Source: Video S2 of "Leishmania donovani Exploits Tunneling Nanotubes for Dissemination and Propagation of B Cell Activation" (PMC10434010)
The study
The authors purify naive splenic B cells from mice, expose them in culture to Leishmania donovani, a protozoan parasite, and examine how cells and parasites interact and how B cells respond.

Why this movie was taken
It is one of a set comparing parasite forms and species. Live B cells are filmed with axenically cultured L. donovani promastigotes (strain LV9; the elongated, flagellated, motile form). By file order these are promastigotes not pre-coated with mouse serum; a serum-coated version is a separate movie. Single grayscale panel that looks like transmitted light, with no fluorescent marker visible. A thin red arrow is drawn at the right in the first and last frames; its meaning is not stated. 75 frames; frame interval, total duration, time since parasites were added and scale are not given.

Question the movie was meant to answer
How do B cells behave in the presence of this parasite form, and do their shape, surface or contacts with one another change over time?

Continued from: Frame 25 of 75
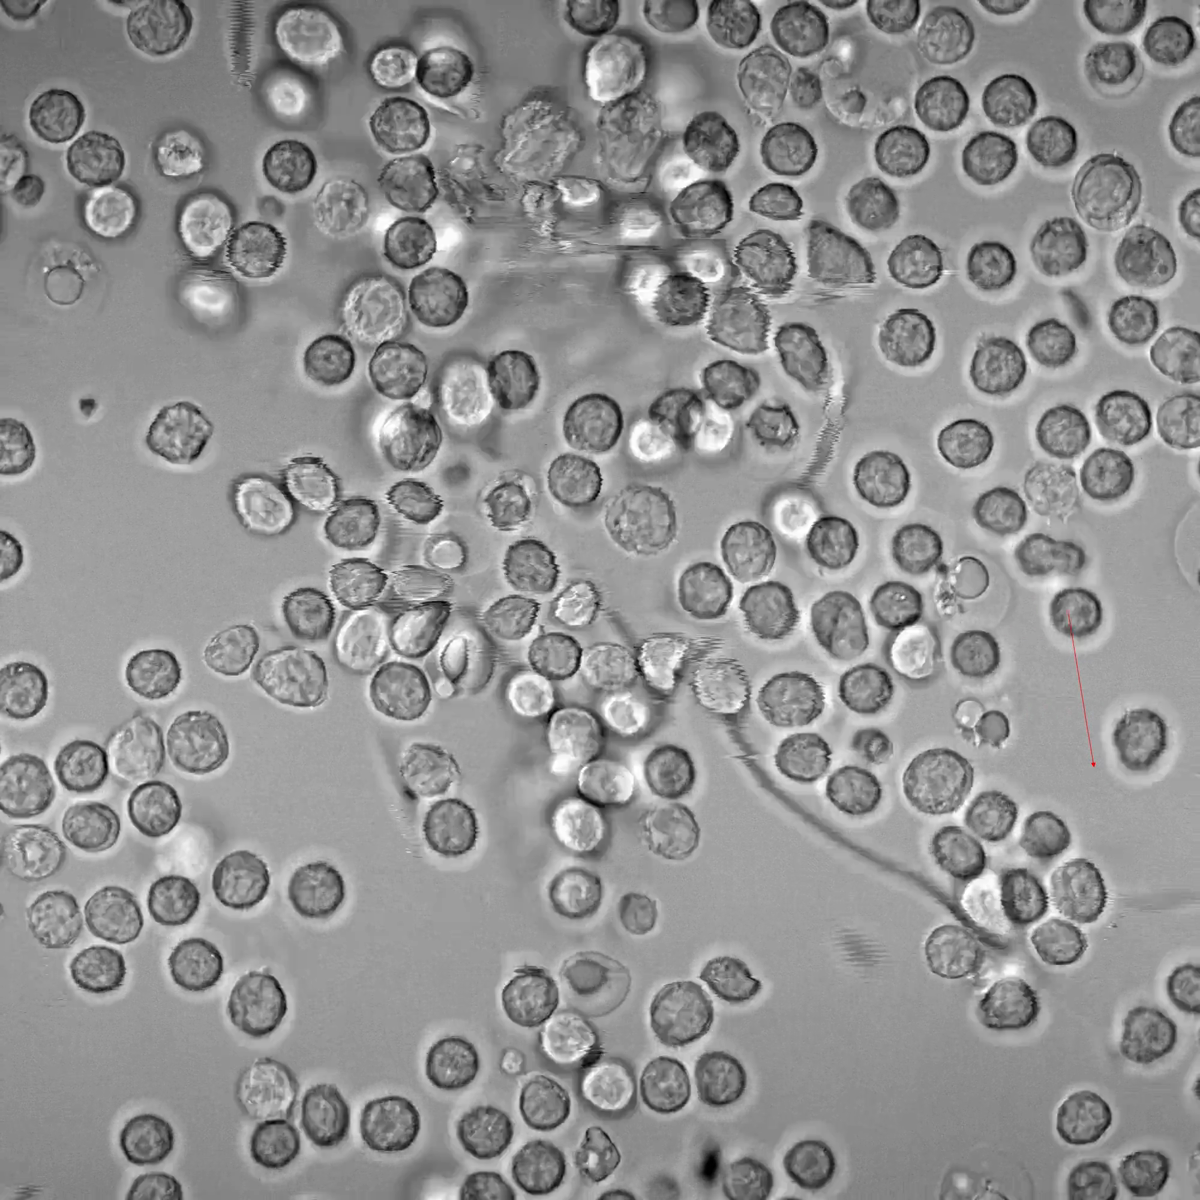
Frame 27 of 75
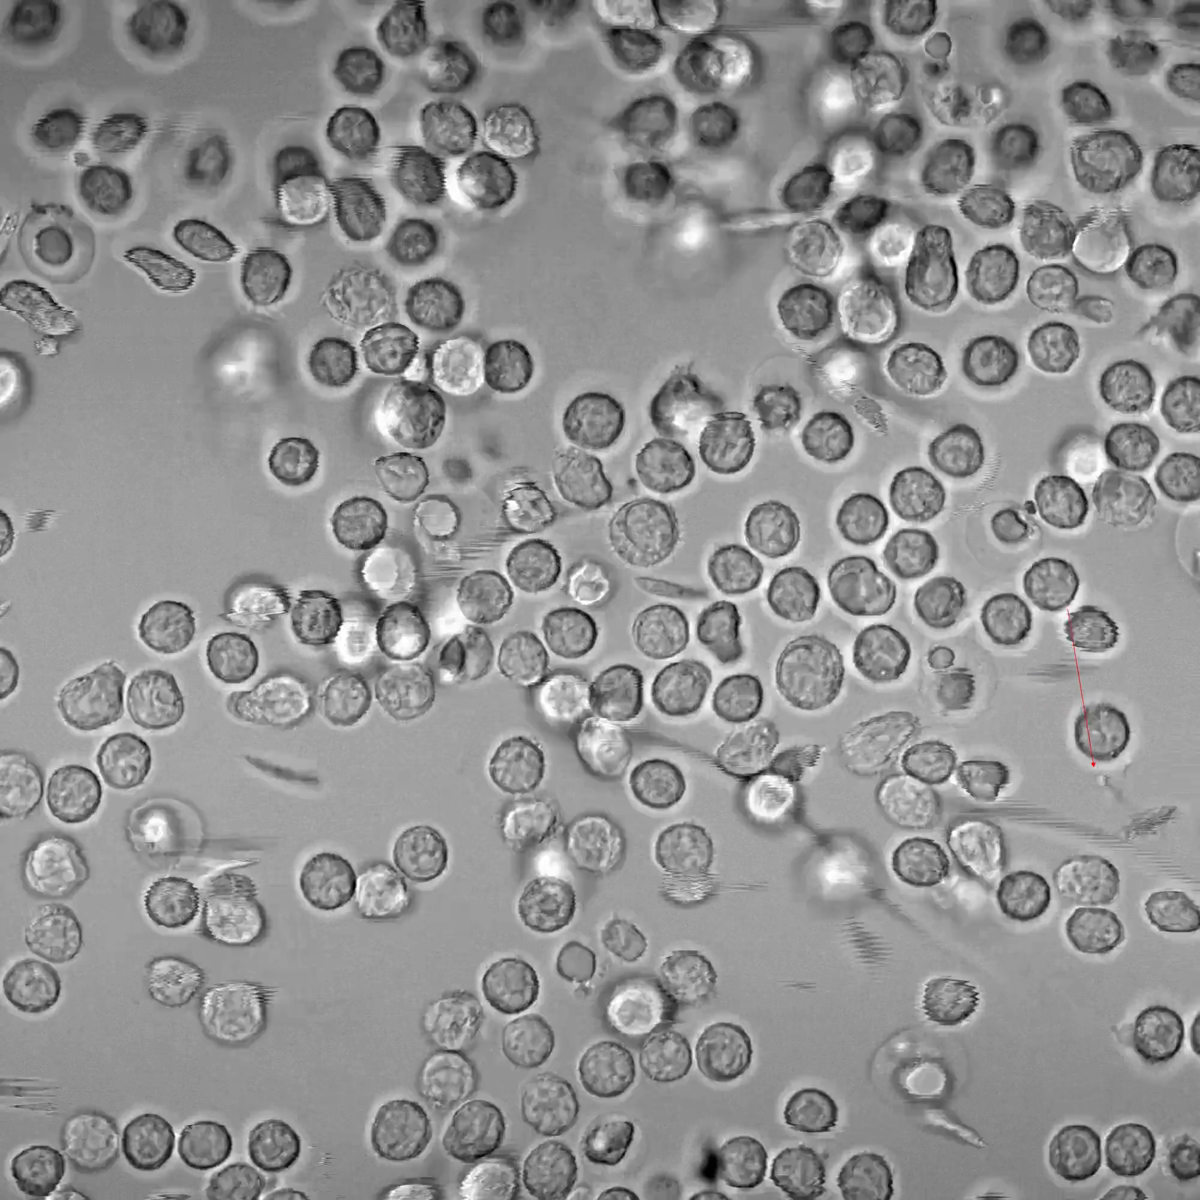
Parasite stirring has undone the pile above the B-cell row, returning its cells to the banks of a reopened gap. Promastigotes still streak the right bank, while one row cell holds its place as its neighbours reshuffle. The lower-right rosette also loosens, so its contacts were weak too.

The long filament disappears, then partly reappears out of focus along a similar line, with two raised B cells apparently on or above it. It spans many B-cell diameters, so my earlier reading as one fast promastigote is doubtful; a fibre, or parasites joined end to end, fits better.

Two B cells show changes less easily blamed on scanning. One in the row keeps a ragged tuft on its upper edge, perhaps a membrane projection or attached parasite. Just below, a round cell becomes smoothly notched, possibly by pressure, adhesion or early damage. A nearby spindle-shaped parasite barely moves, and most surrounding B cells stay round, so there is no collective shape response.

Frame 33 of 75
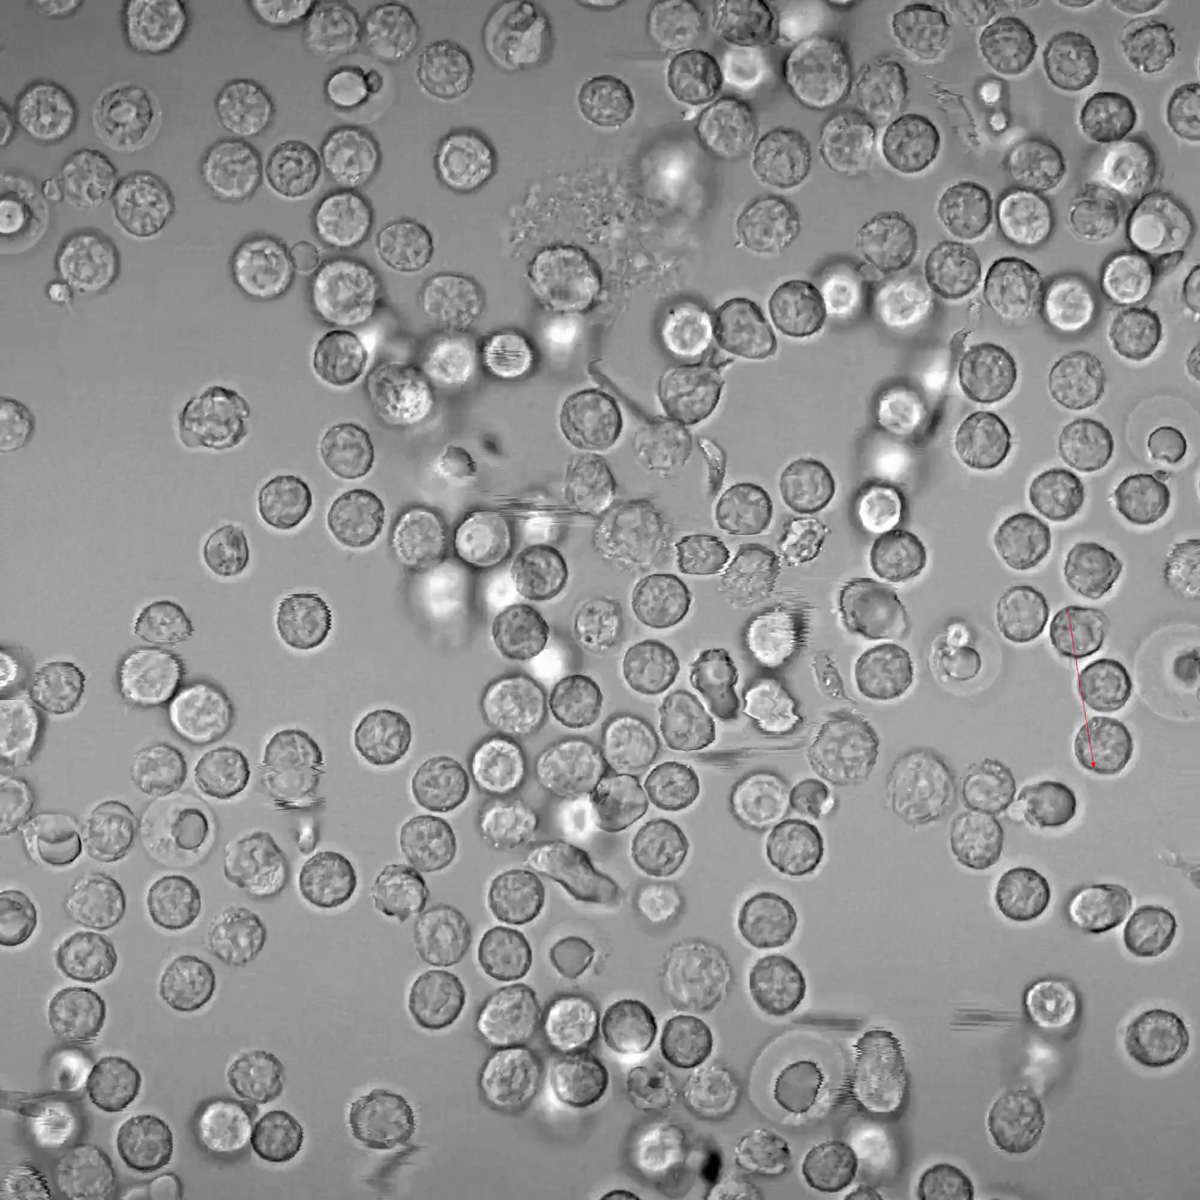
Parasites are now gathering cells and debris as well as stirring them. In the gap above the B-cell row, a heap of B cells crossed by beating streaks builds up, then clears to leave a large cell beside a fine, granular patch. It resembles the sheet lost in the earlier pile-up, so it is probably the same membrane or spread cell, dragged along and resettled. B cells also form a curved string and a raised column, with slender parasites lying along the column.

At the right, one rod-like parasite keeps an end against the same B cell for four successive views while its free tip shifts. This favours true attachment over chance overlap, yet the B cell stays largely round and in place. In the row, the tufted cell almost smooths, then bears fine projections again as a thin parasite comes to lie between it and its neighbour. The notched cell below turns oval and then shortens without leaving its place, favouring pressure or its own movement over early damage. Farther down, another cell keeps a bleb-like lobe while shifting, so its change may be injury or death. The very long filament is gone, leaving its identity unresolved.

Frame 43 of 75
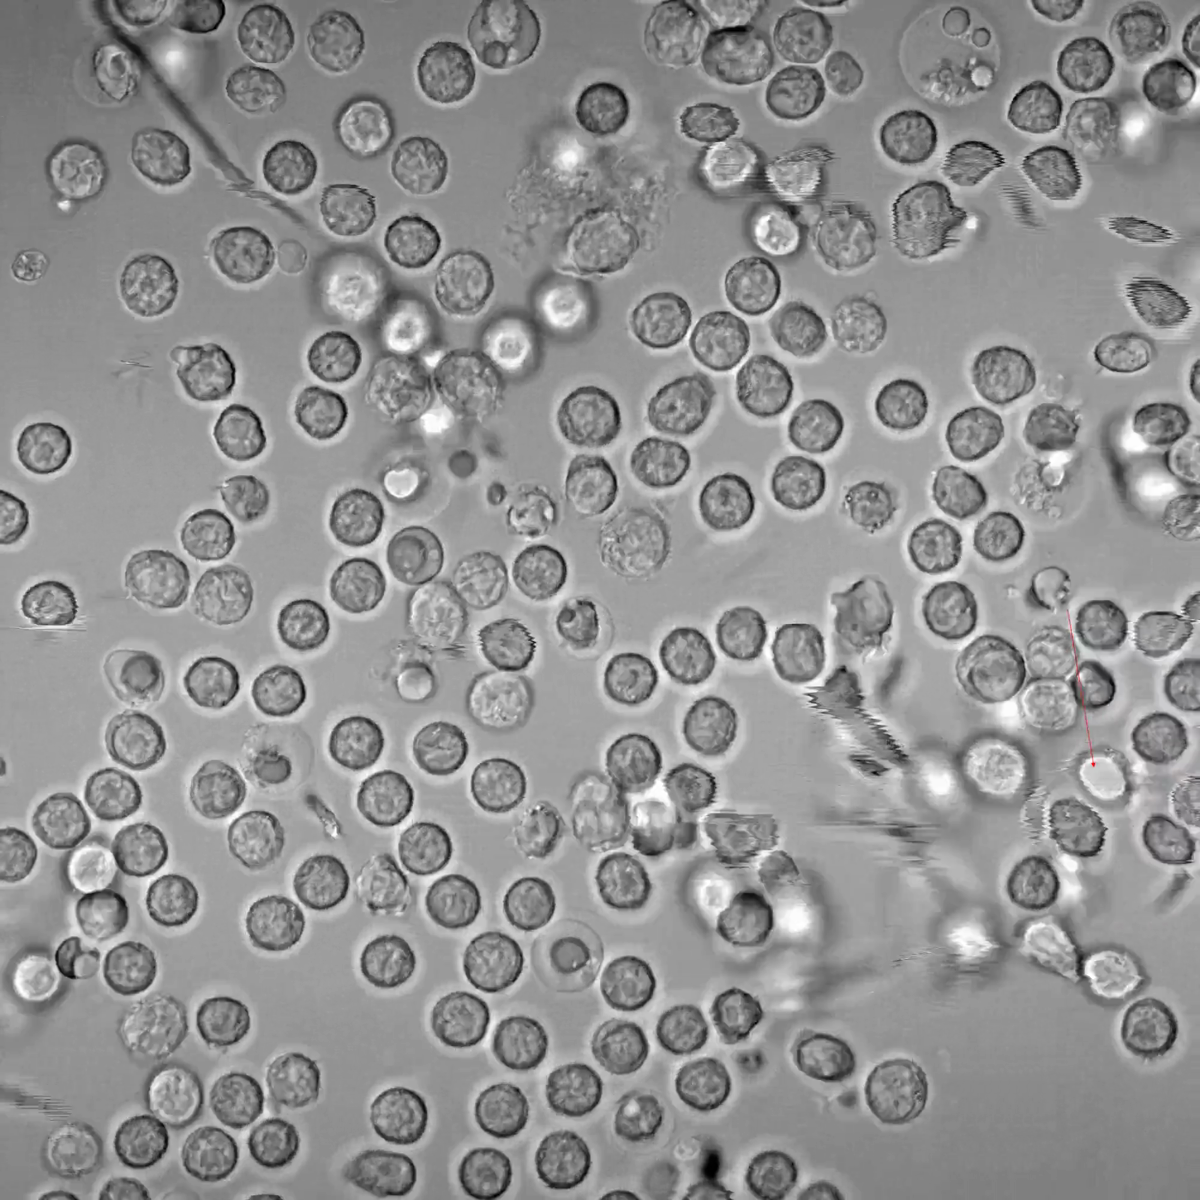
The B cells settle into a flatter, more even layer over the left and centre, so gathering by the parasites was again temporary. The granular patch keeps its place beside the large cell as neighbours shift, suggesting it is stuck to the substrate or snagged on flagella. At the lower right, a fresh burst of beating streaks begins to break up the layer.

One B cell now changes shape in a way flow hardly explains. The formerly notched cell, just below the round B cell that keeps its place, rounds up, puts out lobes with a ragged fringe, elongates to about one and a half times as long as wide, then shortens again. It scarcely moves and its neighbours stay put, so this looks like its own membrane activity, whether crawling in place, activation or early death. The tufted cell beside it is mostly smooth.

At the right, a large granular cell, two smaller B cells and a dark, blebbed cell end up more tightly packed, so weak adhesion is possible there. Just left, a dented cell becomes lobed and ragged while a spindle-shaped parasite lingers below; it was already irregular and may be dying. A very long, out-of-focus filament reappears at the upper left, favouring a fibre or linked parasites.

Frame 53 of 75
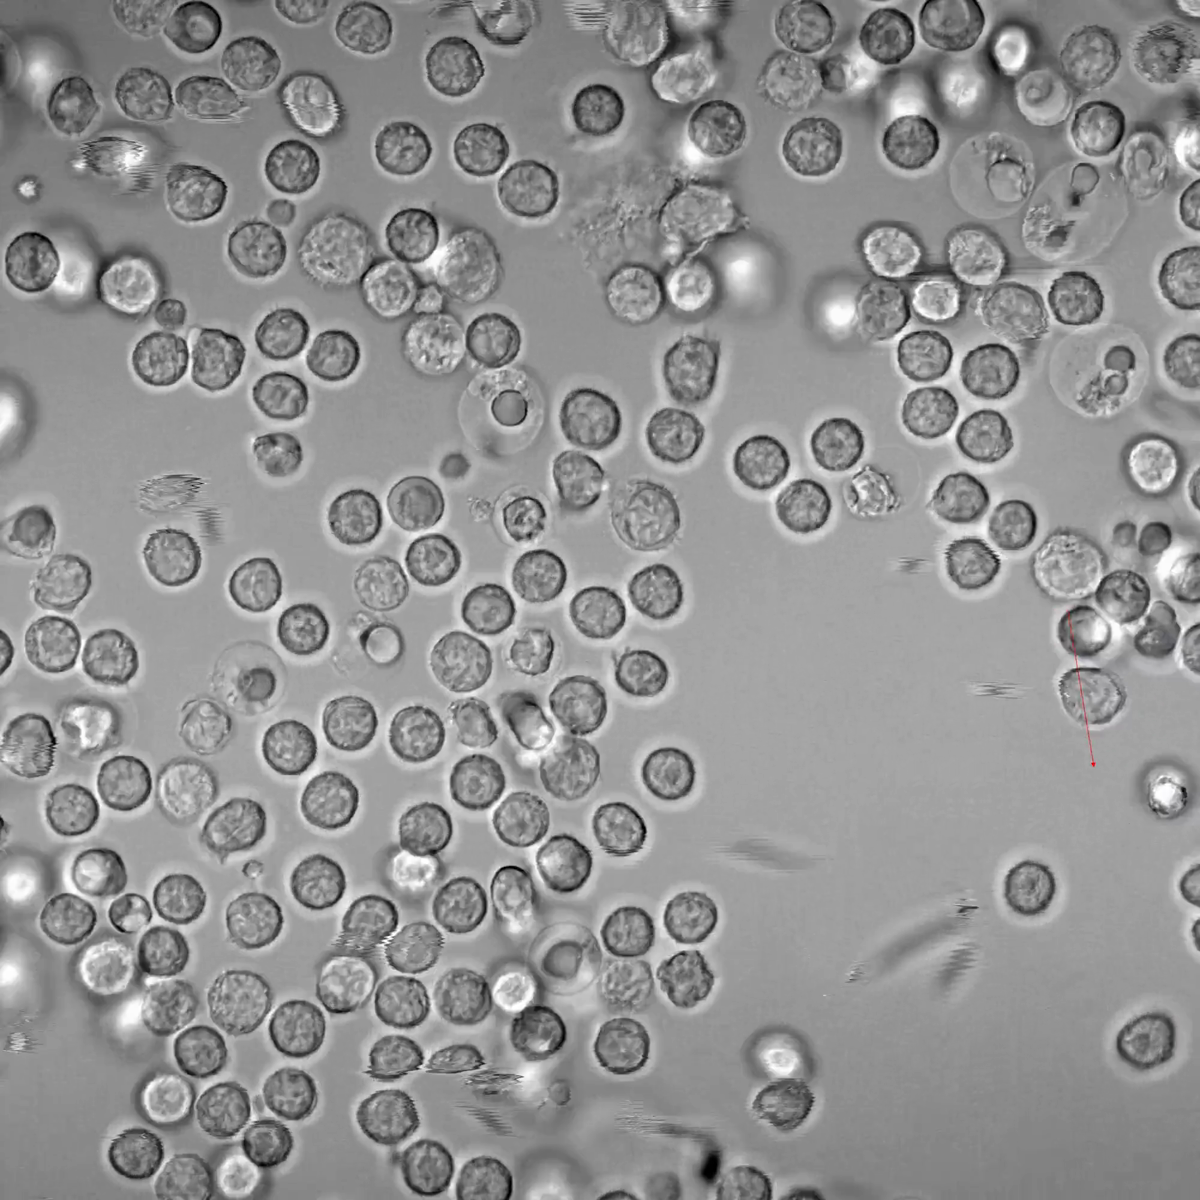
The promastigotes have opened a wide, lasting gap among the B cells, clearing it early and then largely maintaining it. The cell-free share of that area roughly doubles, from about 40% to 80%. Two blurred, spindle-shaped parasites waver near the same spot for most of the interval, so they are probably tethered there. Larger streaks sweep past and vanish, yet few B cells return. One B cell stays close to these parasites and remains round.

Two neighbouring B cells in the row above the left bank keep remodelling their surfaces. The once-tufted cell puts out a crown of fine projections on one side and keeps it over several views. The changeable cell beside it bulges, rounds fully, then bulges again. Both stay in place next to a B cell that remains round, so this is probably their own activity. Elsewhere in the left bank many cells stretch during one disturbance and are round afterward, favouring motion during scanning.

The granular patch barely moves while its large neighbour shifts aside. A ballooned cell in the left bank holds steady, whereas a spotted cell above the gap probably crumples inside a faint envelope, consistent with progressing death but no visible parasite attack.

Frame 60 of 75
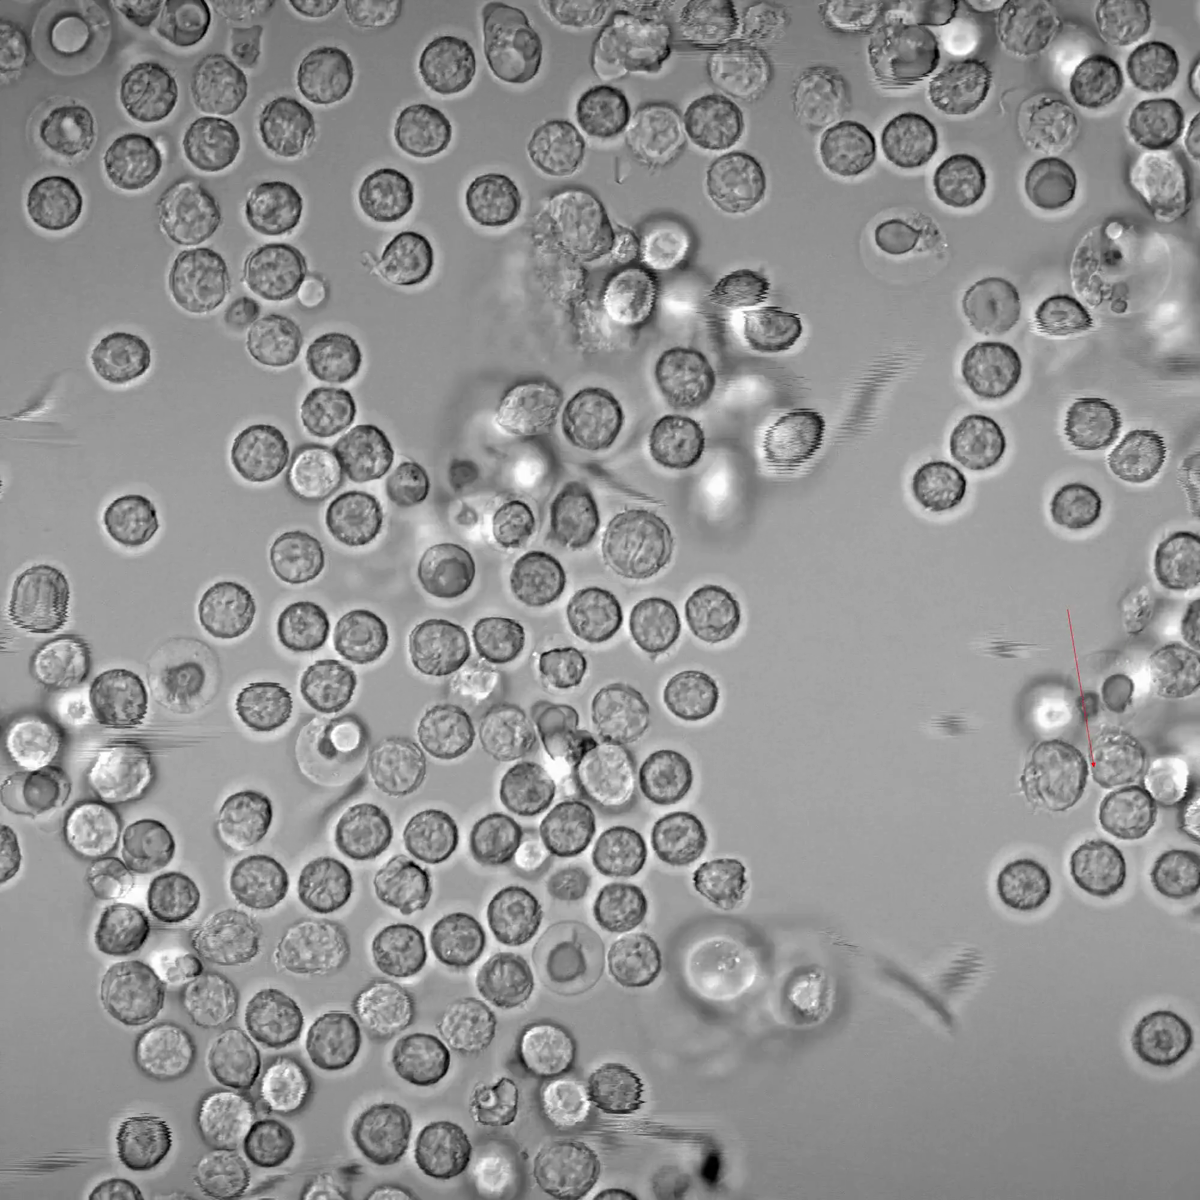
At least two B cells now change shape in a way scanning cannot easily explain. In the left bank, a cell with a small pointed tip becomes triangular, then pear-shaped, keeps a taper over successive views, then rounds up. A rod-like parasite comes to lie beside it and remains nearby as the cell rounds. Higher up, the changeable cell below the fixed round B cell elongates to about 1.6 times as long as wide, then becomes a tapered drop, with parasite streaks near it only later. Brief polarisation, as in crawling, fits both; a pull by contact is possible for the first. Their neighbours stay round, so this is not a collective response.

Parasite stirring reshapes the gap. Late in the interval, the B cells bridging its upper end part, and a beating streak appears there. Two parasites keep swinging near one spot within the gap, supporting tethering. At the right, a large granular cell and small dark bodies probably shift down together, modestly favouring cohesion.

The granular patch finally shifts and looks narrower, so its substrate attachment was weaker than I suggested. The swollen cell in the gap drifted in from below, so it does not mark new lysis.

